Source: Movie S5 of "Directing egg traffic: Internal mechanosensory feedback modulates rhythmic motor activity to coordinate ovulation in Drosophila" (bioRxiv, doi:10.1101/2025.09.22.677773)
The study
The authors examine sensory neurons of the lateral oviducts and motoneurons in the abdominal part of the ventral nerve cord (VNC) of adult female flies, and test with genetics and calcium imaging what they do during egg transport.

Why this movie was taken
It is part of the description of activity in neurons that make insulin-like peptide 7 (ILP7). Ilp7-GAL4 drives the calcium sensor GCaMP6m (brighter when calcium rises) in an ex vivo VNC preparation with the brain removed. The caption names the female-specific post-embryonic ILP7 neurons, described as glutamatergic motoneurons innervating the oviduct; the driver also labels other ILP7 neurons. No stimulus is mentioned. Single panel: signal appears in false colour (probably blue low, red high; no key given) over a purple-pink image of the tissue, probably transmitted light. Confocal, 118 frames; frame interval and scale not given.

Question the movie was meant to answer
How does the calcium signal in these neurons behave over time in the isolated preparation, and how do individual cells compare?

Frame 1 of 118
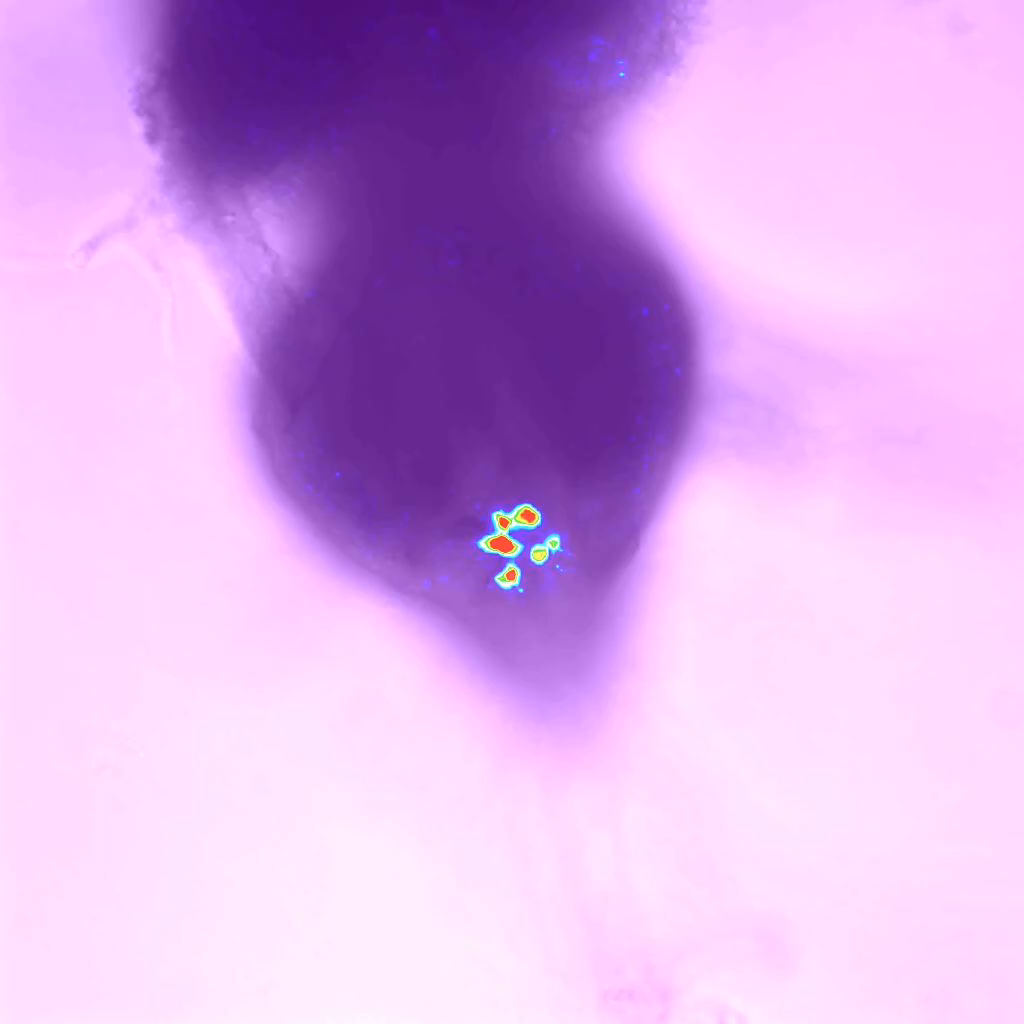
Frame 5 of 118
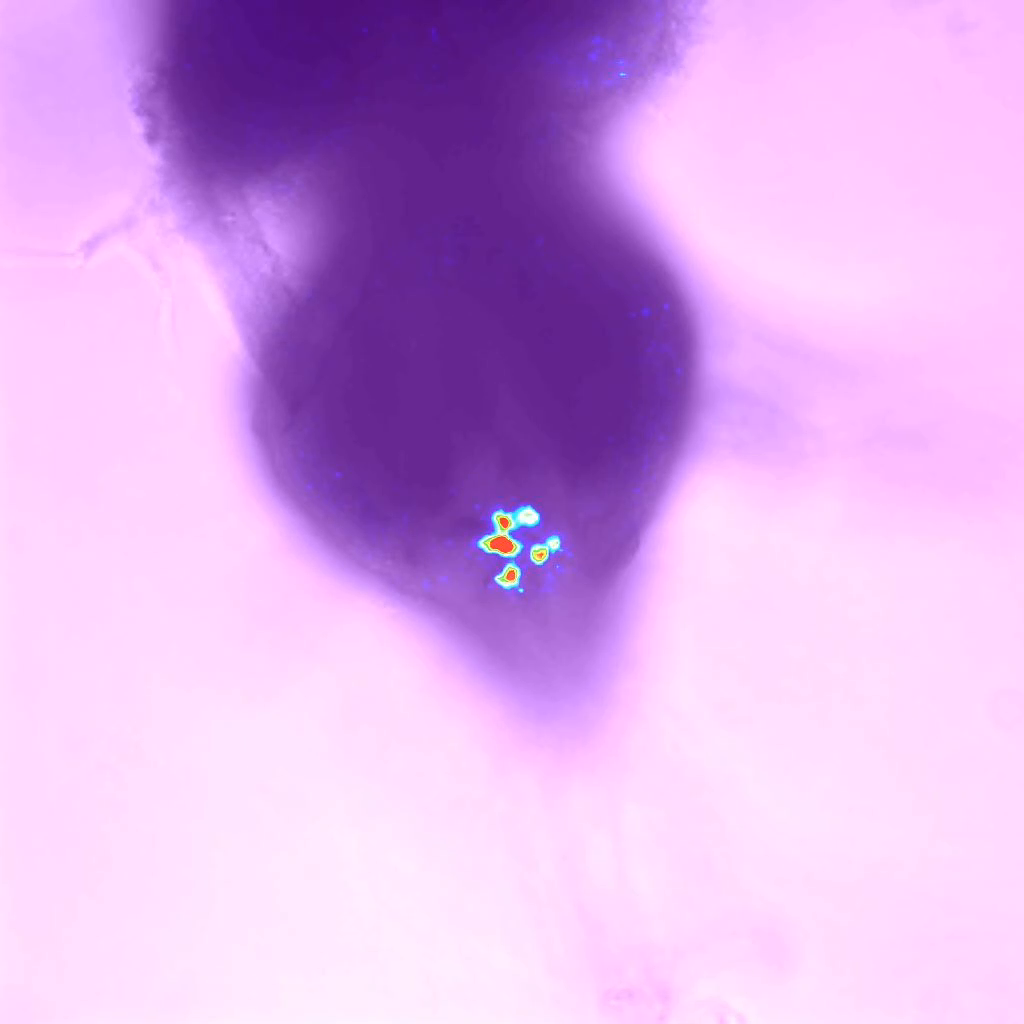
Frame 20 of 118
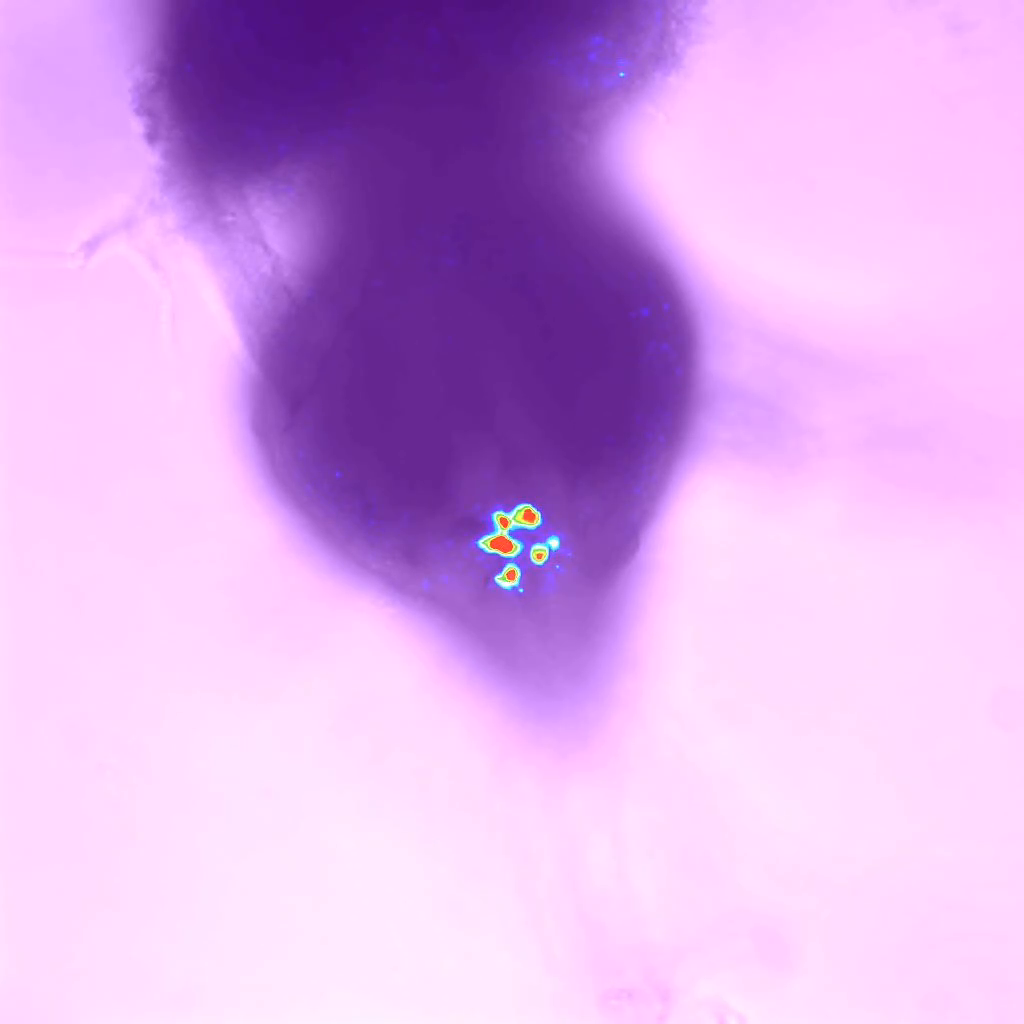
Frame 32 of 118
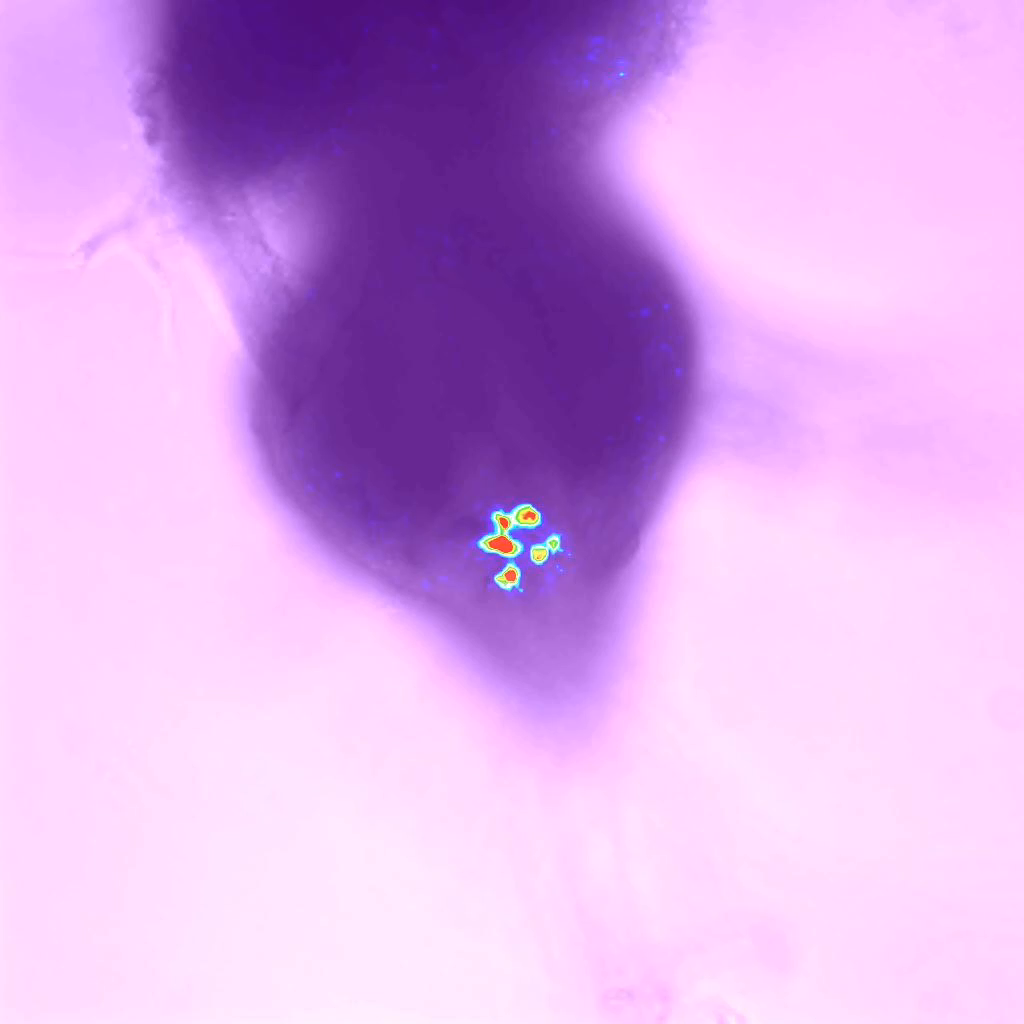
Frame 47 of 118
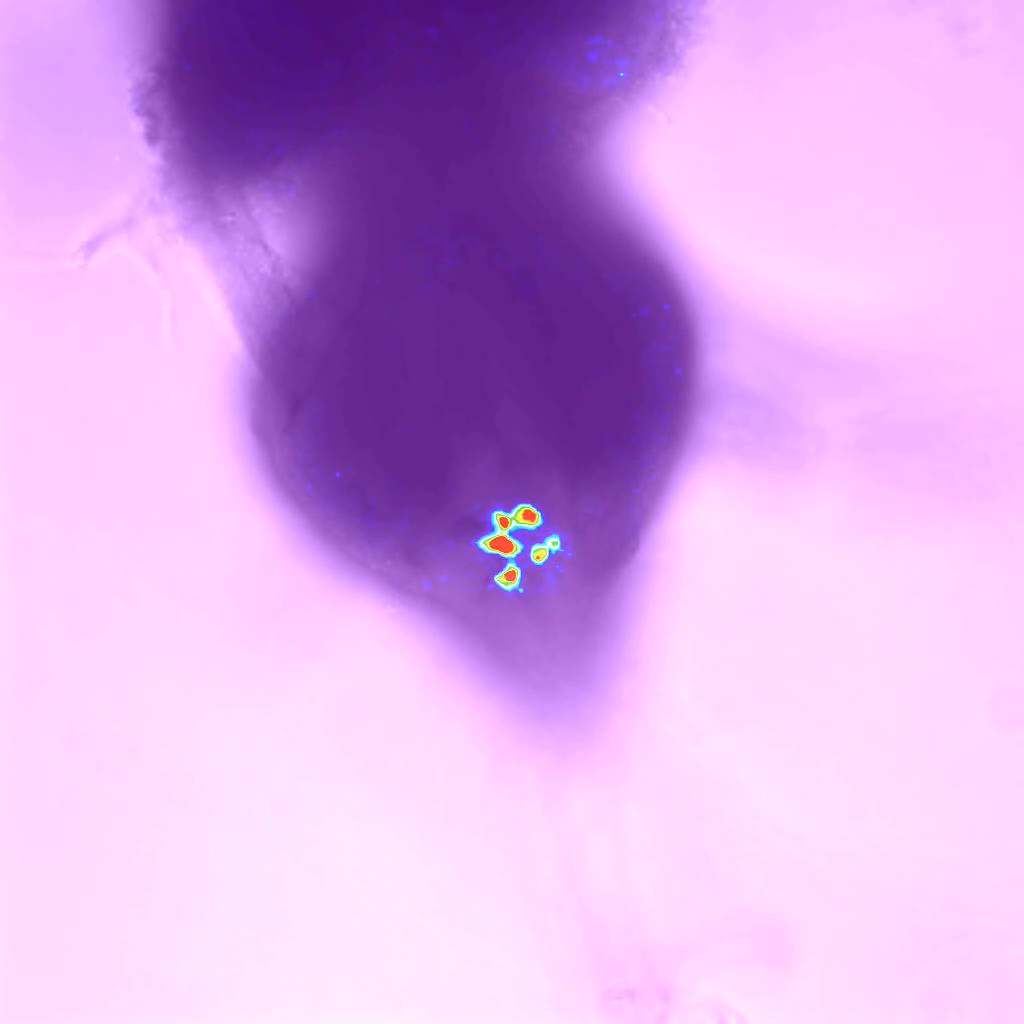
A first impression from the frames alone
One ILP7-GAL4 neuron cycles deeply without the brain while its neighbours do not. Frames: the cell's GCaMP6m signal falls to barely above tissue four times (lows near 12, 39, 65 and 101) and returns each time to the upper part of the display scale, with no stimulus mentioned. No other cell shows a pause of similar depth, not even the one touching it. The stable outlines and rims of the others argue against focus shift or bleaching. Inference: the cell has its own burst-generating currents or a private local input. It may be a different ILP7 subtype or in a different state from its neighbours. The background does not predict a single cycling cell.

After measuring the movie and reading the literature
One nerve-cord neuron pulses; five neighbours do not
In one isolated fly nerve cord, 1 of 6 visible ILP7-driver neurons dropped its calcium signal to near background four times and recovered, with no matching deep drop in the other 5, and the source paper already plots what appears to be this cell and a similar one-cell rhythm in another recording.

Not tested, and not testable here: synaptic or spike block, cell identity, raw fluorescence and a second preparation of these cells. The cause of the rhythm is therefore inference.

ILP7 motoneurons supply the fly oviduct, and the movie asks how they behave without the brain. The observation holds for 1 of 6 visible cells. One anterior cell falls four times to just above tissue, with lows at frames 12, 39, 65 and 101, and recovers each time. Falls take 7-10 frames and recoveries 4-5, as a neuron that stops firing and restarts would give (inference).

None of the five neighbours follows. The main worry was that saturated cells conceal the same cycle. When the cycling cell is low, its bright area is 12% of the plateau value; the neighbours stay at 98-107%, where a 30% dimming would have given 66-80%. Dips near 10% could still hide. Not all neighbours are steady: the smallest varies substantially and is often brighter when the cycling cell is low, but 10% of time shifts match that relation and only two of four troughs show it. XY drift is negligible; focus was not measured. Two of four falls start near a probable video keyframe, yet the falls are gradual and confined to one cell, and the paper's own trace has the same dips.

The interpretation is partly supported. A rhythm without the brain is what the authors report; it survives digestion, slower, and they call it intrinsic or local without excluding network input. A distinct fixed cell type is poorly supported: in the paper's eight-cell recording one neuron cycles, and after eggs are moved a different one takes over. That is one recording, with two adjacent regions. Part of the contrast may still be class, since some neighbours look embryonic by position.

The one-cell pattern does not repeat in the other movies. In S6 two of four regions cycle, partly in step, which counts against strict independence. In S7 three of nine cells vary most deeply and without correlation, but several others also vary. S4 was not measured.

The finding is in print. Fig. 6E's pink trace has four dips at the same relative times, and Fig. 6H plots the contrast between cells. What remains is the count: in this movie one of six cells appears to be the source of the 'female-specific' trace. Nine literature searches found no earlier ILP7 rhythm, but the key paper on ILP7 subtypes could not be read. Recording identified cells in several preparations, with synapses and then spikes blocked, would decide the cause.

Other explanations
(1) A distinct, fixed cell type. For: the authors label the trace female-specific, and some neighbours (large B, posterior cells) are probably embryonic by position, so a class difference could explain part of the contrast. Against: the rhythm moves from ROI 4 to ROI 2 in Fig. 6H (1 recording), and embryonic cells oscillate in S6. About 0.15. (2) Private local synaptic input: untested; the authors leave network input open; about 0.4 as main driver, overlapping with state dependence. (3) Saturation hiding matching deep cycles: against, 5 of 5 neighbours in the area test; under 0.05; small cycles open. (4) Focus, motion, bleaching or video coding: against, low XY drift, steady touching cell, full recovery, matching dips in Fig. 6E; focus not measured; about 0.03. (5) Bright steady neighbours are damaged and calcium-loaded: not excluded; about 0.15. Flat high traces also occur in Fig. 6H, some with later changes in level.

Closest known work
Nearest: the source preprint 10.1101/2025.09.22.677773 (opened): same cells and rhythm, Fig. 6E very probably this cell, Fig. 6H the same contrast. Left as new: only the 1-of-6 count in S5. PMC11327148 (opened by keyword): octopaminergic reproductive-tract neurons differ in excitability; two recorded types had few spontaneous spikes; different cells, no rhythm. PMC10356611 (opened by keyword): oviDN calcium in brain neurons, dips at ovulation; different cells, in vivo. PMC10713638 (opened, search words incl. ILP7 and calcium gave no match): abdominal-ganglion egg-laying neurons by activation and silencing. PMC3915572 (Castellanos 2013, ILP7 subtypes): not readable, known only through Fig. 5D. Abstracts only: PMC9450890 (independently paced calcium oscillations in fly gut cells); PMC8263059 (Aplysia pacemaker neurons in isolated ganglia).

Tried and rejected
Matching deep cycles hidden by saturation: rejected for 5 of 5 neighbours. Antiphase of P and D: not supported (10% of shifts; 2 of 4 troughs), not excluded. Independent cycling in S6, claimed in my first draft: withdrawn, because trough lists coincide more than expected although correlation is not significant. Raw S6 correlation of about 0.6 reflects partly shared decline. Frame 118: late change in several cells, excluded. Video coding as cause: considered and rejected on gradual, cell-specific change.

